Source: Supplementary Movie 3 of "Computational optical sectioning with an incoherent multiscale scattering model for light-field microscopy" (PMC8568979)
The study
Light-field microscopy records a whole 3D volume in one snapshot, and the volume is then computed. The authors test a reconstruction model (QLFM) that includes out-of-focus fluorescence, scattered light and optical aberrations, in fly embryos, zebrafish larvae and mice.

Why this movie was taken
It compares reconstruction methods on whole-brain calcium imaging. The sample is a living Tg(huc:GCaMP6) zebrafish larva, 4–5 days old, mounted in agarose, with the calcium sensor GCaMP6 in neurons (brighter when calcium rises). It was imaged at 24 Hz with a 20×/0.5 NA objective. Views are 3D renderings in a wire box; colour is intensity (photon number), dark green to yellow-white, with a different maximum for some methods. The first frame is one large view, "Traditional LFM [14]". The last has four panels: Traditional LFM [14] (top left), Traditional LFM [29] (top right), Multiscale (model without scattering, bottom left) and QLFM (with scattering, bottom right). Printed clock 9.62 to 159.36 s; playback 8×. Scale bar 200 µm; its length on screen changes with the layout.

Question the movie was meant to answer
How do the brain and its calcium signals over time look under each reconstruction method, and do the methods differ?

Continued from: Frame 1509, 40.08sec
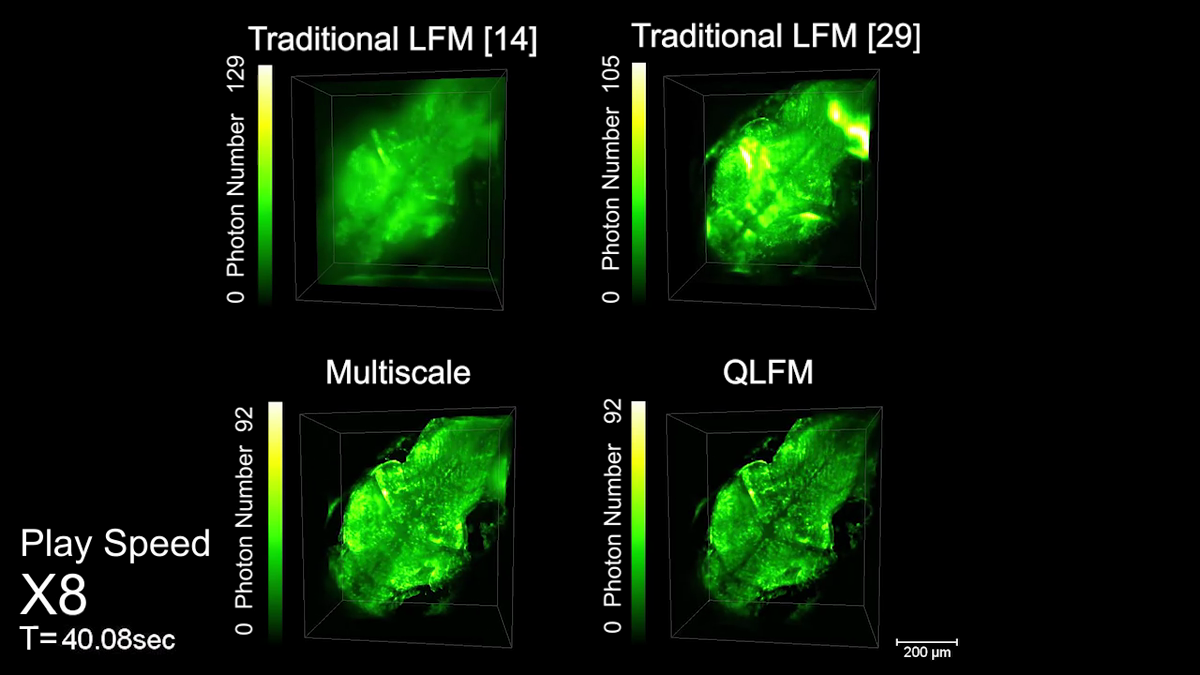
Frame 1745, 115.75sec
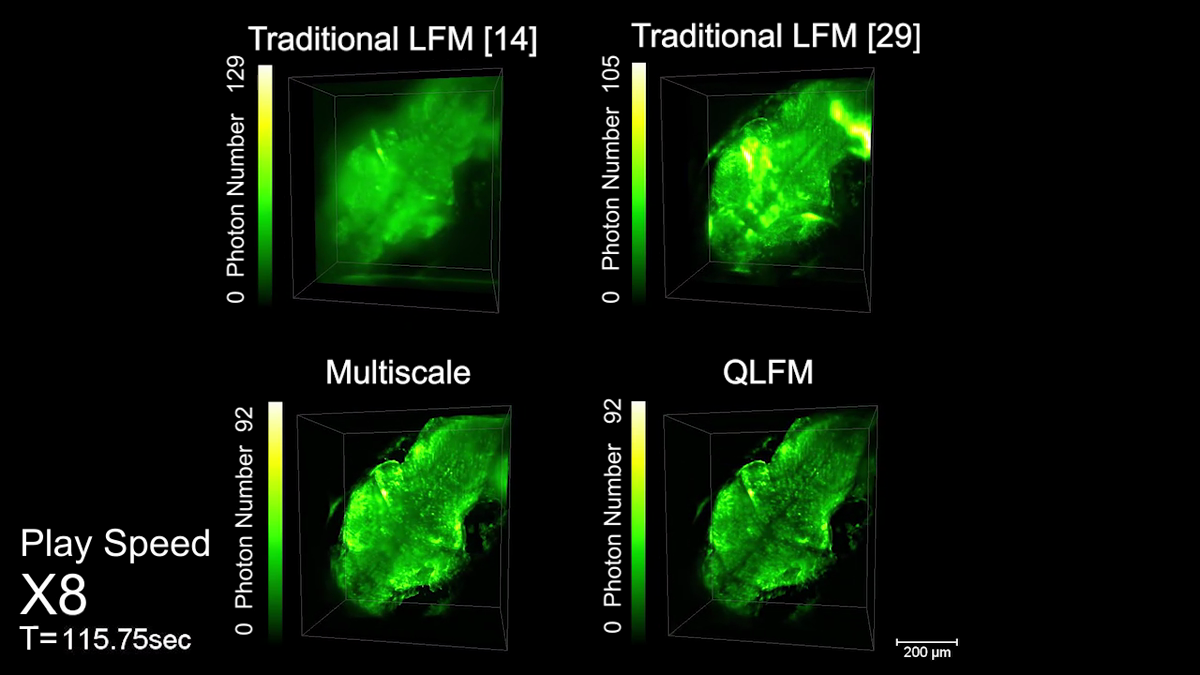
The brain takes about 8 to 10 s to return from the paired bursts: in Multiscale and QLFM the remaining signal falls from 40.08 s to near its earlier level by about 48 to 50 s. A small bump in the probable cerebellum at 41.36 s suggests brief further firing on the way down. The slow tail fits calcium being cleared and GCaMP6 releasing it after intense firing, with some activity continuing. Later there is no large burst, but at 106.77 s both hindbrain flanks and part of the tecta brighten together in Multiscale and QLFM, at about a fifth of the burst's strength, and fade by the next sample. The tissue does not visibly jump then.

The view swings away and almost back, so 40.08 and 115.75 s can be roughly compared. The tecta glow somewhat less at the later time in Traditional LFM [14], and the bright patches beside the midline in Traditional LFM [29] are slightly smaller. Calcium left from the bursts was still being cleared at 40.08 s, but bleaching or the imperfectly matched view could also contribute.

The thin streaks at the rear of the tecta blur out as the view turns and partly return with it, supporting layered tissue or fibres seen edge-on rather than firing. The strands in the cavity beside the hindbrain persist throughout, fitting a fixed structure, though neurites and autofluorescence remain indistinguishable.

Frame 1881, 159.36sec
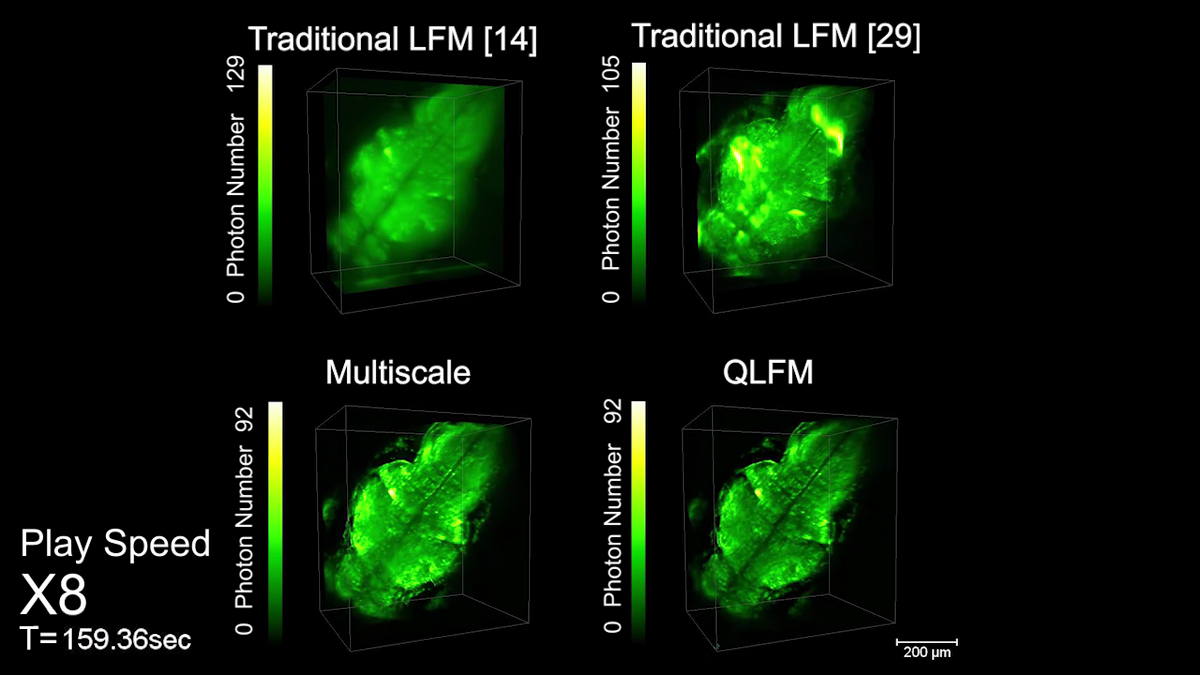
The brain has weak shared activity late in the recording. At 152.95 s both hindbrain flanks and the tecta brighten together in Multiscale and QLFM, at about a fifth of the strength of the bursts near 36 s, and fade by the next sample. Traditional LFM [29] shows a smaller rise then, and [14] one at 154.2 s, as expected from its lagging panel. A fainter rise of similar pattern occurs at 136.3 s in the newer models. Their return to the same flanks suggests that a common hindbrain circuit is recruited repeatedly, at different strengths. The compact spot behind one tectum and the cerebellar margin keep their places, fitting resting GCaMP6 in sensor-rich tissue.

The two halves of the brain separate along a continuous dark groove from forebrain to hindbrain as the view turns to look along it. It is clear in Multiscale, QLFM and even Traditional LFM [14], where I had called it only faintly traceable. This agreement strongly favours a real midline with little sensor, probably ventricle or cell-poor tissue. Traditional LFM [29] instead puts bright patches beside and across it between the tecta at nearly the same time, so much of that glow is probably misplaced light.

The dim patch outside one tectum also appears in Multiscale, so it is probably real tissue, possibly retina.

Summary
In this larval brain, firing neurons admit calcium, which binds GCaMP6 and brightens it; clearance of calcium and its release from the sensor then dim the signal. Activity comes at three scales over a steady resting glow set by sensor density and baseline calcium. A few cells beside the midline fire from about 10 to 18 s, and a lateral patch at 16–17 s. Then much of the brain fires in two bursts. Combining the replays, the first begins between 34.31 and 34.63 s and is mostly gone by 36.55 s. The second peaks between about 37.5 and 38.5 s and takes until about 48–50 s to clear. Cerebellum and hindbrain flanks rise about 15–35% in displayed brightness, tecta about 10–15%, and forebrain least and latest. At 37.5–37.8 s the tissue jumps about 3 µm and returns, so the larva probably tried to move. Weak bilateral rises, mainly in the hindbrain flanks and tecta, follow the same clock in separate replays at about 21, 107 and 153 s, at roughly a tenth to a fifth of a burst's strength. The clock restarts with each comparison, so these are replays of one recording, not repeated events.

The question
The methods clearly differ in anatomy. At 159.36 s, nearly the same moment appears as haze with a visible midline in Traditional LFM [14], bright misplaced masses in Traditional LFM [29], and bright points, probably cell bodies or small clusters, with tissue borders in Multiscale and QLFM. QLFM lowers the background further (159.04 s), though its gain over Multiscale is modest here. For activity they agree more than they first appear to: every method shows the pair of bursts, strongest behind the tecta, and Multiscale and QLFM rise by similar fractions. What improves is where the signal is placed, as single points and flank patches instead of haze. The four panels are not exactly in step: [14] lags by about half a second or more and [29] by about a third of a second, so differences in burst timing between panels are not differences in method. Without calibrated traces or independent recordings, accuracy cannot be judged.

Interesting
First, the hindbrain, cerebellum and tecta burst twice about 2.5 to 3 s apart, and the tissue jolts only during the second burst. This could be a weak, then a stronger, swim command, since hindbrain and cerebellar activity accompanies spontaneous fictive swims in other larvae (PMC4841782). I am confident of the bursts and the jolt, moderately so of the motor reading. Tail video or motor-nerve recording, with regional traces at the full 24 Hz, would test it and show which region leads; paralysis would show whether the movement itself adds sensory activity.

Second, weak rises return to the same hindbrain flanks at about 21, 107 and 153 s, without a visible jolt. They may be commands too weak to move the body. I am fairly confident that they are real, because separate replays and methods agree, but not of their role. Longer recordings with nerve activity, and silencing of the flank cells, would test this.

Third, a compact spot just behind one tectum stays bright and has no clear match across the midline. Multiscale and QLFM both show it (80.48, 159.04 s), so it is probably real; it could be sensor-rich neuropil or tonically active cells. A calcium-insensitive red marker, silencing with tetrodotoxin, and several larvae would separate these.

